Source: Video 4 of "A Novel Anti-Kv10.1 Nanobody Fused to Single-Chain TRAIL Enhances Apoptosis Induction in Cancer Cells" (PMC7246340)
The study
The authors make antibody fragments against the potassium channel Kv10.1, fuse them to the death ligand TRAIL (single-chain form, scTRAIL), and test the fusion proteins on cultured human cancer cells, in flat culture and as spheroids.

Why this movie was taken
It belongs to a set of three on spheroids of Capan-1 pancreatic cancer cells mixed with RLT-PSC stellate (stromal) cells, 4,000 of each seeded. The caption and title card name no fusion protein, so this is taken to be the untreated comparison; the other two received scFv62-scTRAIL or VHH-D9-scTRAIL. The methods add cycloheximide with the fusion proteins; whether this well had it is not stated. A title card comes first, then a single view from an IncuCyte live-cell imager. Red: mCherry in stellate cells. Green: caspase-3/7 reagent, reporting apoptosis. Capan-1 cells have no colour of their own. Imaged for 24 h after onset of treatment; last clock reads day 1, 0:00. Scale bar 300 µm; field 1.70 x 1.27 mm.

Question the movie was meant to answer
How do the red and green signals and the spheroid's shape behave over 24 h when no fusion protein is named?

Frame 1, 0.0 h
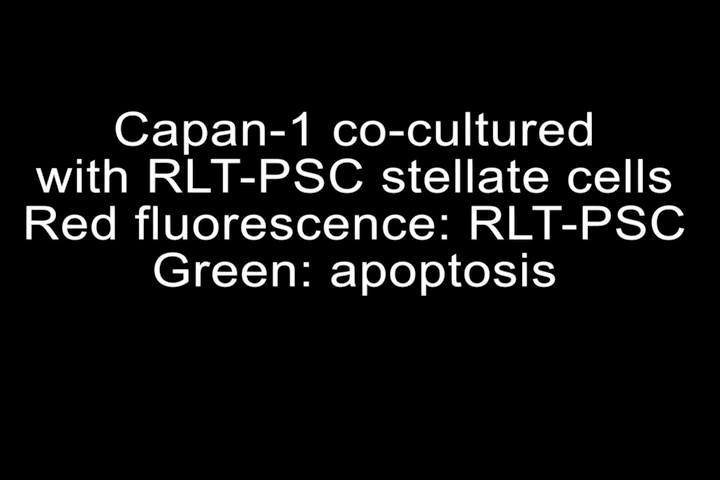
The system is a small model of pancreatic tumour tissue: Capan-1 carcinoma cells packed into one spheroid with RLT-PSC stellate cells, the stromal partner. In pancreatic tumours, stellate cells lay down matrix and contract it, and in mixed spheroids they often help pull the aggregate compact, while carcinoma cells hold together mainly through epithelial junctions. The mCherry reports where the stellate cells are and whether they keep their cytoplasmic contents; the unlabelled Capan-1 cells must be inferred from the rest of the spheroid's mass. The caspase-3/7 reagent lights up once executioner caspases cleave it, so it marks apoptosis in either cell type.

TRAIL kills by clustering death receptors DR4 and DR5, which activates caspase-8 and then caspase-3/7. The card names only the co-culture and its two reporters, with no fusion protein, so this well probably shows baseline turnover: scattered death from crowding or poor nutrient supply, against which TRAIL-driven killing can be judged. If cycloheximide was added, it could raise that baseline by depleting short-lived survival proteins such as c-FLIP.

No cells are in view yet, so the spheroid's starting compactness, stellate cell distribution and level of apoptosis remain unknown.

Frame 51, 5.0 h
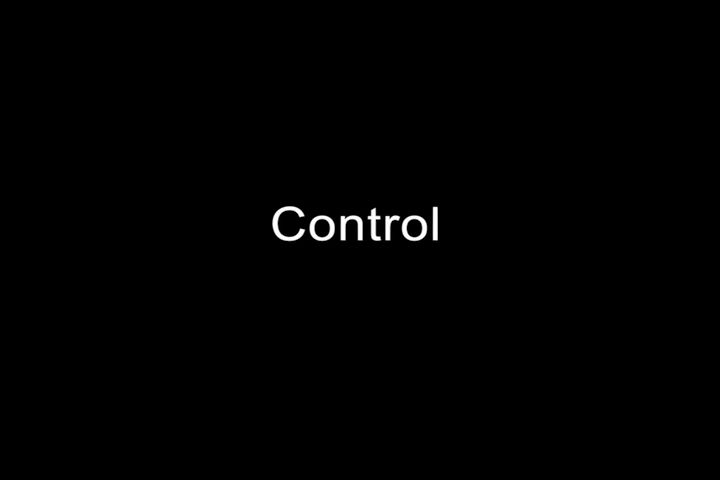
The spheroid is now identified as the control by a second title card, which supports the earlier guess that its cells received no scTRAIL fusion protein. Without added ligand, DR4 and DR5 on the Capan-1 and stellate cells should not be clustered from outside, so any caspase-3/7 signal that appears would more likely come from ordinary turnover, limited supply to the spheroid's core, or stress from handling. The card does not say whether "control" means medium alone or medium with cycloheximide. That matters, because blocked protein synthesis could by itself slow growth and matrix production and raise background apoptosis.

No cells have been shown yet, and the 5 h label counts title frames rather than culture time, so nothing can be said about early compaction, stellate cell position or caspase activity.

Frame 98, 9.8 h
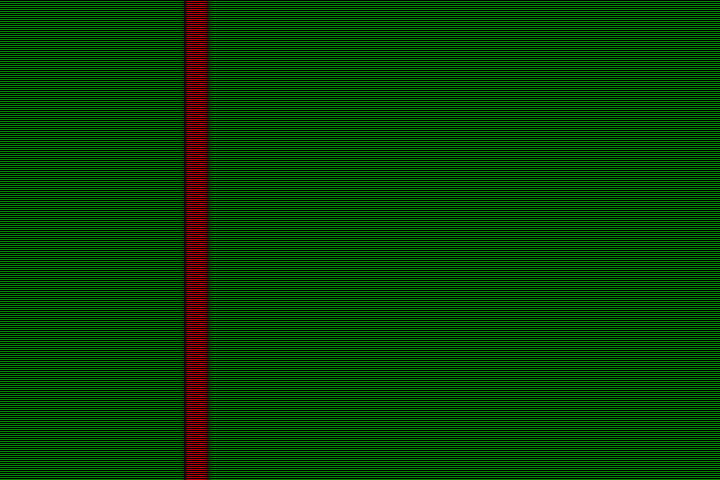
The spheroid's cells are still unseen, so nothing can be said about apoptosis, stellate cell position or compaction over this interval. The frame holds only regular stripes and a straight vertical band, most likely a video transition or decoding fault, and the pattern should not be read as caspase-3/7 or mCherry signal even though it shares the reporters' display colours.

Real caspase activity would appear as cell-sized spots, because each dying cell cleaves the reagent within its own body, and stellate mCherry would follow cell bodies or clusters inside a rounded aggregate. Neither shape is present. The earlier expectation of low, scattered baseline death without added TRAIL therefore remains untested, and the 9.8 h label still cannot be taken as time in culture.

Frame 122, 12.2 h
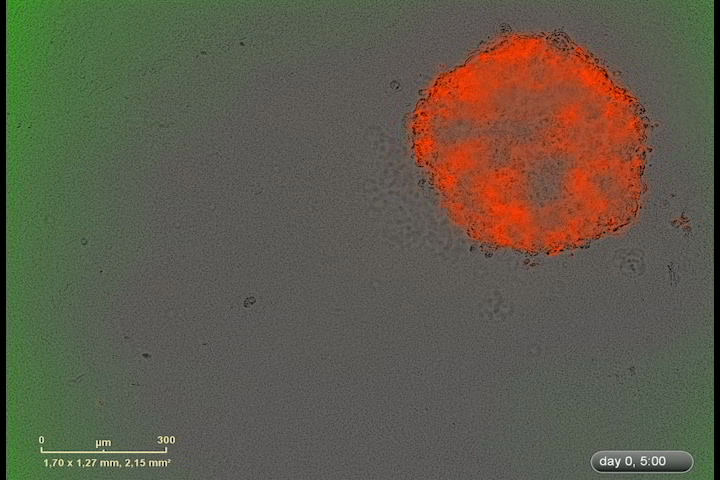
The mixed culture is intact as one cohesive, rounded spheroid about 570 µm across at 5 h on the frame's own clock, which replaces the 12.2 h label. Stellate cells retain strong mCherry and lie in patches and along much of the rim. The dim islands between them are probably Capan-1 clusters, suggesting that the two cell types have partly sorted, perhaps through Capan-1 epithelial adhesion, although depth and uneven mCherry expression could also dim the signal.

No distinct cell-sized caspase-3/7 spots stand out, which fits low apoptosis without added TRAIL, though bright mCherry could hide weak signal; the diffuse haze at the field edges is background. Outside the spheroid lie a few rounded cells, a small faintly mCherry-positive cluster and, against one side of the rim, a pale out-of-focus field of rounded bodies without mCherry. These could be unlabelled cells that never joined; in colon cancer lines some cells stay out of spheroids because they lack adhesion proteins (PMC5773514). In other spheroids this large, the core often runs short of oxygen, but this view shows no clear dying core. With this first view of the cells, growth or compaction cannot yet be judged.

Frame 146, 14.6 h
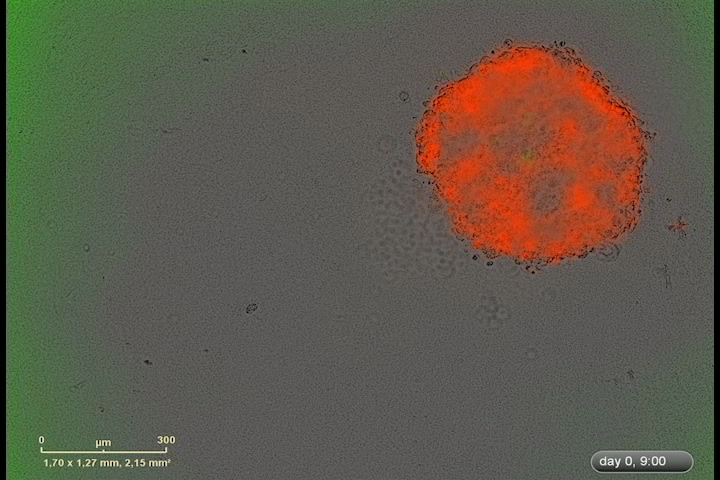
The spheroid has begun to show a little apoptosis while staying cohesive. Between 5 and 9 h on the clock, executioner caspases become active in a few places: faint caspase-3/7 signal appears near the spheroid's middle by 8 h and sharpens into one or two small spots by 9 h, with a fainter speck at the rim. This slightly revises the earlier picture of no distinct death. The spots lie in an mCherry-poor region, so the dying cells may be Capan-1, but weak signal is also easiest to see there. Limited oxygen or nutrients in the core could be responsible, as could ordinary turnover or cycloheximide if present; a projected view cannot give their depth.

Most stellate cells keep their mCherry, and the same patches and dim islands persist, so the two cell types have not visibly rearranged. The diameter changes by only a few percent, too little to claim compaction, and the rounded cells along the rim remain mostly attached.

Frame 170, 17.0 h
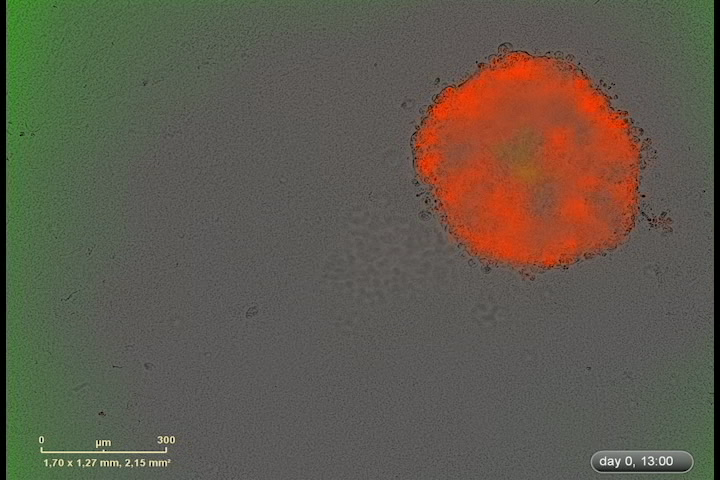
Apoptosis is becoming concentrated in the spheroid's middle: between 9 and 13 h, separate caspase-3/7 spots grow and merge into one diffuse patch. Two foci are still apart at 10 h, a third appears beside them by 11 h, and by 13 h they form an irregular patch roughly 140 by 90 µm. Several neighbouring sites activating in turn suggests that a region is under stress, not that one cell died and its signal spread. Another mCherry-poor island nearby stays free of clear signal, so low mCherry alone does not explain where the reporter appears. This strengthens the idea of core stress, probably from limited oxygen or nutrients, though cycloheximide could lower the cells' tolerance. Light scattering from deep cells and softer focus may spread the signal, so dying cells cannot be counted or typed.

Most stellate cells retain mCherry in the same patches, and the spheroid's outline draws in by only 1-2%, so death has not compromised overall cohesion. At the rim, more rounded cells protrude, perhaps from loosening, blebbing or a focus shift. The small, faintly mCherry-positive cluster outside moves about 50 µm closer and appears linked to the rim by 12 h; stellate processes could be pulling it in, but passive drift is possible.

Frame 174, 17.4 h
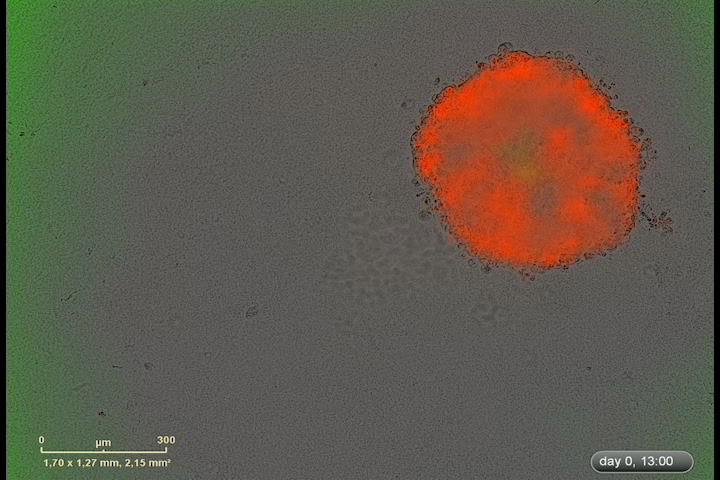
The spheroid has no new biology to report, because the clock still reads 13 h and this is the same time point held on screen. The central caspase-3/7 patch, the stellate cells' mCherry pattern, the rim and the small outlying cluster are all unchanged. This pause therefore says nothing about whether apoptosis has levelled off or the spheroid has stopped reshaping.

The held view does show that caspase-3/7 signal overlaps moderate mCherry at one end of the patch, while the rest lies where mCherry is weak. Stellate cells could therefore be dying alongside Capan-1 cells, but cells stacked at different depths would give the same overlap, so the dying cell type stays open.

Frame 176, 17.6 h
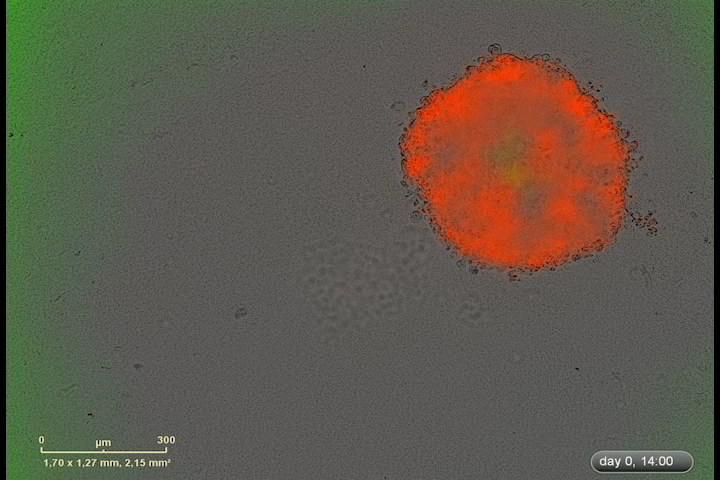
Executioner caspase activity keeps building slowly in the spheroid's middle between 13 and 14 h. The caspase-3/7 patch holds its place among the surrounding stellate cell patches but brightens, most clearly at the end that overlaps mCherry. Apoptosis has therefore not levelled off. A patch that intensifies in place fits more cells in one stressed region activating caspases, or cleaved reagent accumulating in cells already dying; this view cannot separate the two. The mCherry there shows no clear loss, so stellate cells, if involved, have not visibly leaked their contents, although healthy ones above or below could supply that signal.

One rounded cell at the rim now carries a faint caspase-3/7 speck, perhaps an isolated peripheral death, but it needs to persist to count. The spheroid keeps its diameter of about 550 µm, and its outlying cluster stays linked. Its apparent displacement is mostly a field shift shared by the surrounding debris, not migration.

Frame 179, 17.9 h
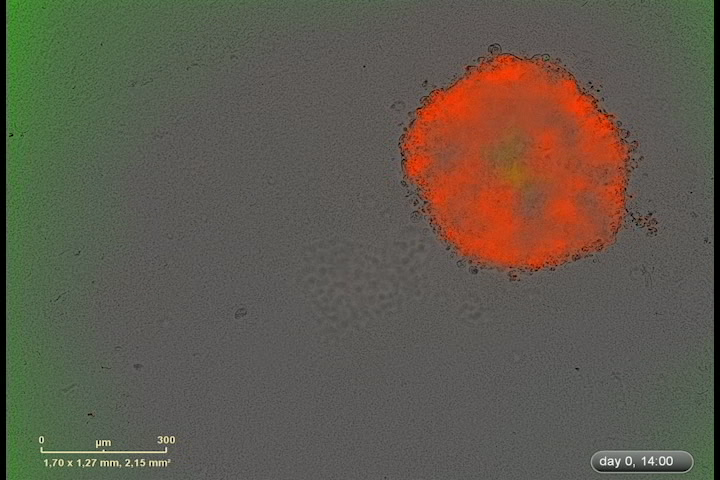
The spheroid shows no new biology here, because the clock still reads 14 h and the same time point is being held on screen. The central caspase-3/7 patch, the stellate cells' mCherry pattern and the linked outlying cluster are unchanged, which says nothing about whether apoptosis is slowing. The caspase-3/7 speck on the rounded rim cell is still there, but only as part of the same exposure, so a lasting peripheral death remains unconfirmed.

The held view does help with scale: at 14 h, detectable caspase activity covers roughly 5% of the spheroid's projected area, while stellate cells keep strong mCherry over most of the rest. Apoptosis therefore looks local rather than spheroid-wide, as would be expected from core stress without added TRAIL. That share is not a fraction of dying cells, since scattering can enlarge the patch and deep or mCherry-masked deaths could be missed.

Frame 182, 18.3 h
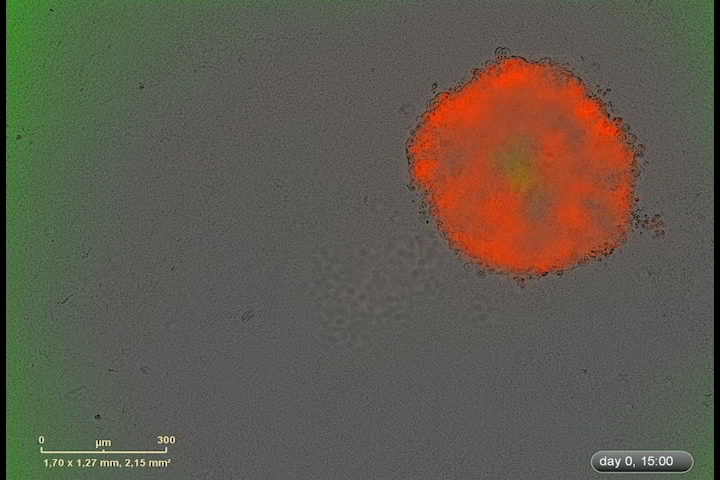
Caspase activity in the spheroid's middle rises more slowly between 14 and 15 h. The caspase-3/7 patch keeps its place and its core stays roughly 140 by 80 µm; its total signal grows by less than a fifth, a step that focus or exposure could affect. Faint signal also reaches the near edge of the neighbouring mCherry-poor island, most of which is still clear. Apoptosis therefore remains largely confined to one stressed region among the stellate and Capan-1 cells. One hour is too short to call a plateau, because cleaved reagent can keep its signal in cells that are already dying.

The faint speck on the rounded rim cell is no longer distinct, so the possible peripheral death raised at 14 h is not supported, although the cell could have rotated or left focus. Rounded cells along one side of the rim look more prominent, perhaps through loosening or blebbing, but they carry no clear caspase signal and a focus shift could sharpen them. Stellate cells keep their mCherry patches, and the spheroid neither compacts nor breaks up. The outlying cluster remains linked, and its displacement is shared with the whole spheroid.

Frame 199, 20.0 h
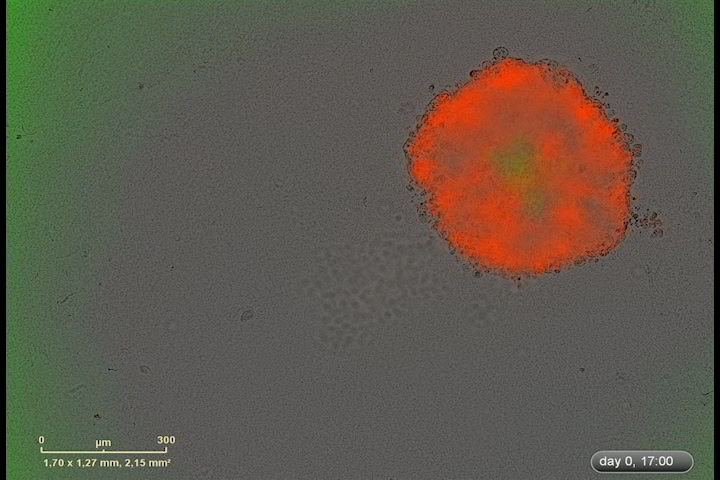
Caspase activation spreads within the spheroid's inner region between 15 and 17 h. The hour to 16 h brings one of the largest rises so far, in the original patch as well as in its neighbour. The neighbouring mCherry-poor island, still without clear signal over most of its area at 15 h, turns faintly caspase-3/7 positive by 16 h and clearly so by 17 h, joining the original patch into an elongated zone roughly 200 µm long. Apoptosis is therefore no longer confined to one patch, and this island has not been spared.

The signal fills an island poor in stellate mCherry, which makes dying Capan-1 cells more likely there, although weak signal also shows best where mCherry is dim. Dim islands nearer the rim remain without clear signal, so position seems to matter as well as cell type, as expected if oxygen or nutrients run short inward. Cycloheximide, if present, could add to that stress.

Stellate cells elsewhere keep their mCherry, the diameter stays near 550 µm, and the rim and linked cluster hold, so this inner death has not weakened the spheroid's cohesion.

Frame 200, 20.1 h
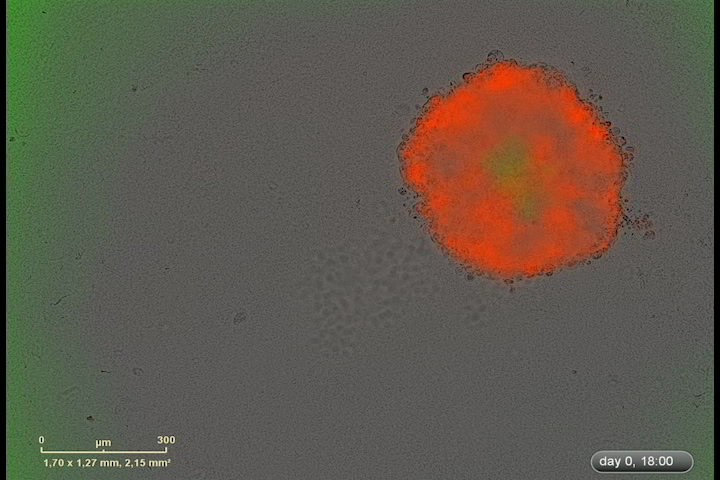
Caspase activity in the spheroid's middle widens between 17 and 18 h more than it deepens. The caspase-3/7 zone becomes a little longer, at about 210 µm, and broader, while its brightest part hardly changes. The later-activating island and the tissue beside the larger patch gain most in proportion, so more cells around the first deaths are probably activating caspases. Slow build-up of cleaved reagent or more scattered light could widen the zone in the same way. The surrounding mCherry pattern persists, so loss of stellate cells is not evident.

A faint caspase-3/7 haze beside the larger patch, in an area of moderate mCherry, is slightly clearer. It may be early apoptosis among stellate cells or in Capan-1 cells at another depth, but it needs to persist.

Dim islands nearer the rim still show no clear signal, which keeps limited inner supply a plausible cause. The spheroid neither shrinks nor sheds its rim, and its outlying cluster remains linked; its displacement is shared with the surrounding debris.

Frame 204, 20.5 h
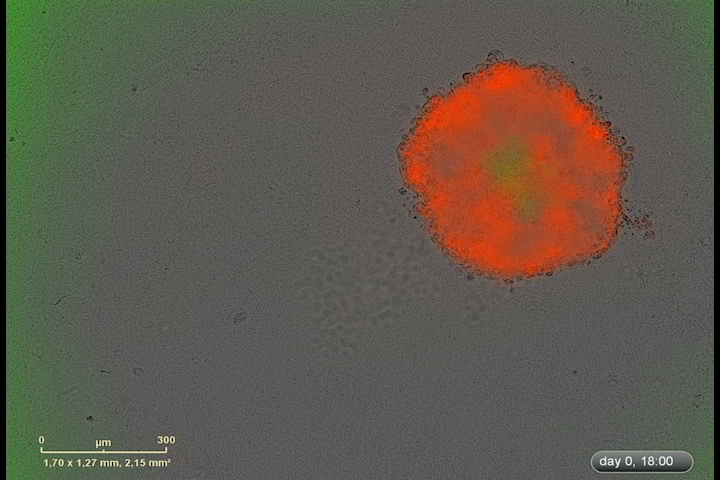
The spheroid shows no new biology here: the clock still reads 18 h and the same time point is being held on screen, so nothing can be concluded about whether apoptosis is slowing. The faint caspase-3/7 haze beside the larger patch is still visible, but this is not a second observation and does not confirm it.

The held view does help test the idea of core stress. The larger caspase-3/7 patch lies almost at the spheroid's geometric centre, and the whole active zone stays roughly 140 µm or more inside the rim. In other dense spheroids, oxygen commonly becomes limiting at about 100-200 µm, so failing supply remains a plausible trigger, perhaps helped by cycloheximide if present. Projection hides true depth, however, and no oxygen or nutrient marker is present. Stellate cells around the zone keep their mCherry, so their loss is not evident.

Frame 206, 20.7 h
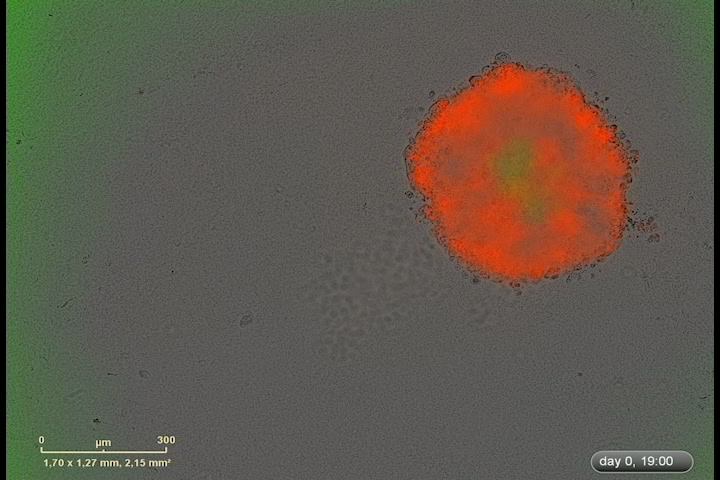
Caspase activity in the spheroid's middle rises only slightly between 18 and 19 h, within the same elongated zone. The larger caspase-3/7 patch and the bridge to its neighbour look a little stronger, but the zone stays roughly 210 µm long, so apoptosis is probably building up among cells already in the stressed region rather than recruiting a new one. Slow accumulation of cleaved reagent would look the same.

The faint haze beside the larger patch is still there at this new time point, which makes it more credible as real caspase activity. It overlaps moderate mCherry, so stellate cells may be dying there, or Capan-1 cells may lie above or below healthy stellate cells.

Dim islands nearer the rim remain without clear signal, still consistent with poor inner supply. Stellate cells keep their mCherry pattern, and the spheroid neither compacts nor loosens; its displacement is shared with the surrounding debris.

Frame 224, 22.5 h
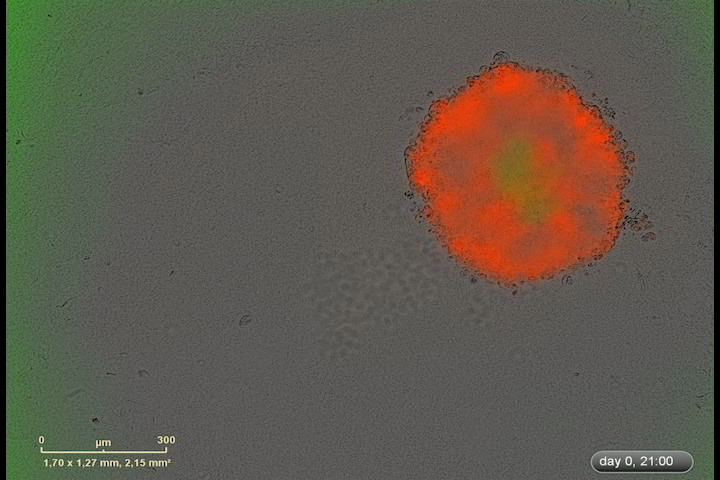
Apoptosis continues to build inside the spheroid between 19 and 21 h, now most clearly in the second patch and in the bridge to the first. Caspase-3/7 signal strengthens there until the two patches read as one nearly continuous zone, about 230 µm long. The first patch changes less, so the later-activating cells are probably catching up with those that died earlier. Accumulating cleaved reagent in already dying cells could add to this.

The haze persists along the bridge, where stellate mCherry is moderate, so it now looks like real caspase activity. Some stellate cells may be affected, although overlap through depth still prevents typing the dying cells.

Dim islands nearer the rim remain without clear caspase signal, so the inward bias expected from poor supply holds. Most stellate cells keep their mCherry, and the spheroid keeps nearly the same diameter and its linked cluster. Rounded rim cells also stay attached, showing that this inner death still does not loosen the aggregate.

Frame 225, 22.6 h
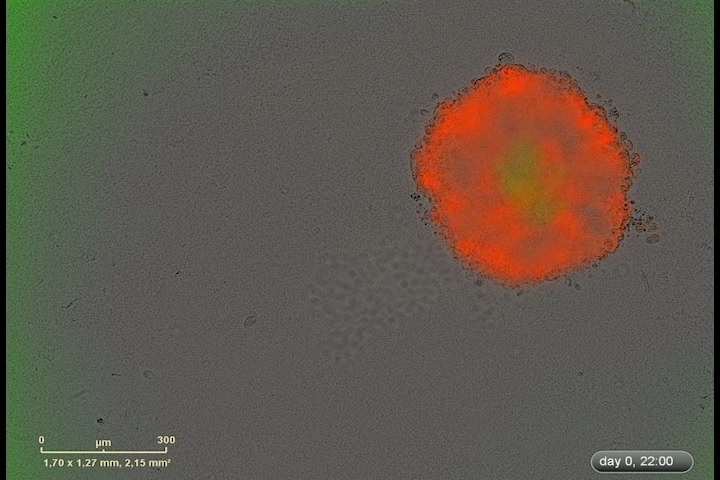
Caspase activity is filling in the bridge between the two inner patches between 21 and 22 h rather than reaching new territory. The bridge and the haze beside it, where stellate mCherry is moderate, look slightly more caspase-3/7 positive, while most of the first patch hardly changes and the zone stays near 225 µm long. Cells between the earlier deaths are probably activating caspases last, although slightly softer focus could also blend the patches. Dying stellate cells remain possible there, but mCherry shows no clear local loss.

A tiny caspase-3/7 speck appears just inside the rim, within a bright stellate patch. It may be a single peripheral death, showing that strong mCherry does not hide every event, but it must persist, since the speck at 14 h did not.

Dim islands nearer the rim still lack clear signal. The spheroid keeps its size, rim cells and linked cluster, and its displacement is shared with the debris, so cohesion holds despite the inner death.

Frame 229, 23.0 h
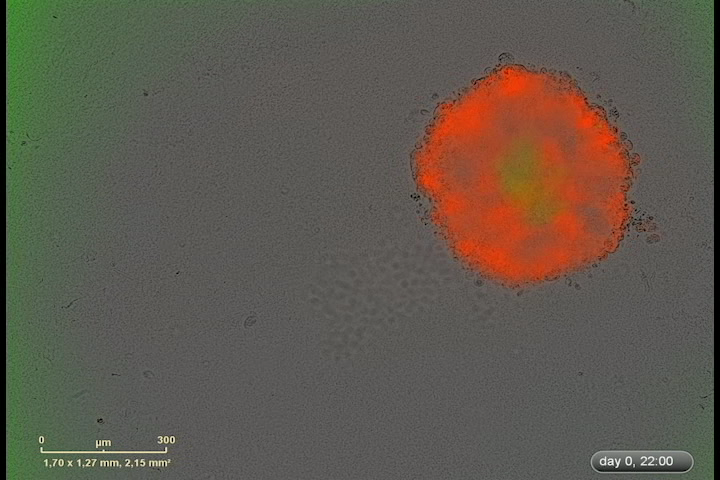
The spheroid shows no new biology here: the clock still reads 22 h and the same time point is being held on screen, so nothing can be concluded about whether apoptosis is slowing. The tiny caspase-3/7 speck just inside the rim is part of the same exposure, so a peripheral death remains unconfirmed.

The held view does allow a comparison with 14 h. The joined caspase-3/7 zone now covers roughly 13% of the spheroid's projected area, against about 5% then, so the region with detectable caspase activity has grown two- to threefold in eight hours while staying within the inner part of the spheroid. Such gradual, outward growth from the middle fits a local stress such as limited supply better than killing throughout the spheroid, though cycloheximide, if present, could contribute. The share is still not a count of dying cells, because scattering enlarges the zone, brighter signal widens its detectable edge, and bright mCherry may mask weak signal. Stellate cells keep strong mCherry around it, and the spheroid remains cohesive.

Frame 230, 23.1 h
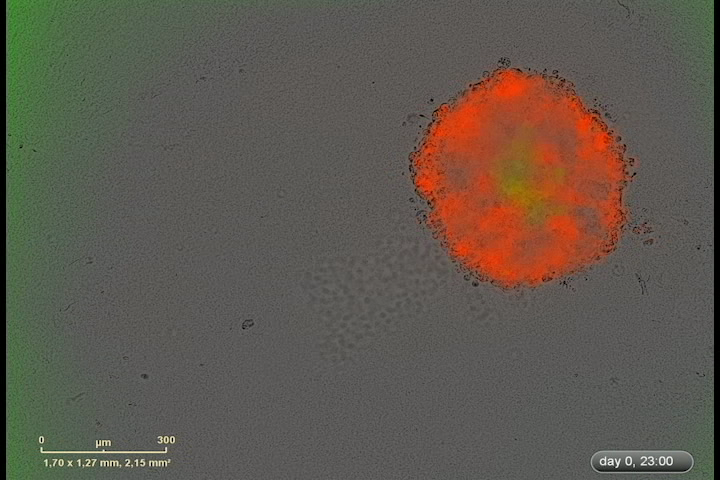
Caspase-positive cells in the spheroid's middle now appear as a patchy group between 22 and 23 h rather than one even zone. The caspase-3/7 signal is strongest where the first patch meets the bridge, and the haze beside it resolves into small separate areas among moderately mCherry-positive tissue. Sharper focus, also evident in the debris and mCherry, could account for much of this, so a burst of new apoptosis cannot be claimed. It does suggest that the merging reported at 21-22 h was partly blur, with dying cells grouped between surviving ones. These small areas keep stellate cell death possible, but depth overlap still prevents typing.

The speck inside the rim is weaker but still detectable at the same place in the tissue, which makes a single peripheral death more credible, though not yet certain. Dim islands nearer the rim still lack clear signal. Rim cells look more granular, probably from focus, while the outlying cluster's link to the rim is now less certain. The spheroid keeps nearly the same diameter and most stellate mCherry.

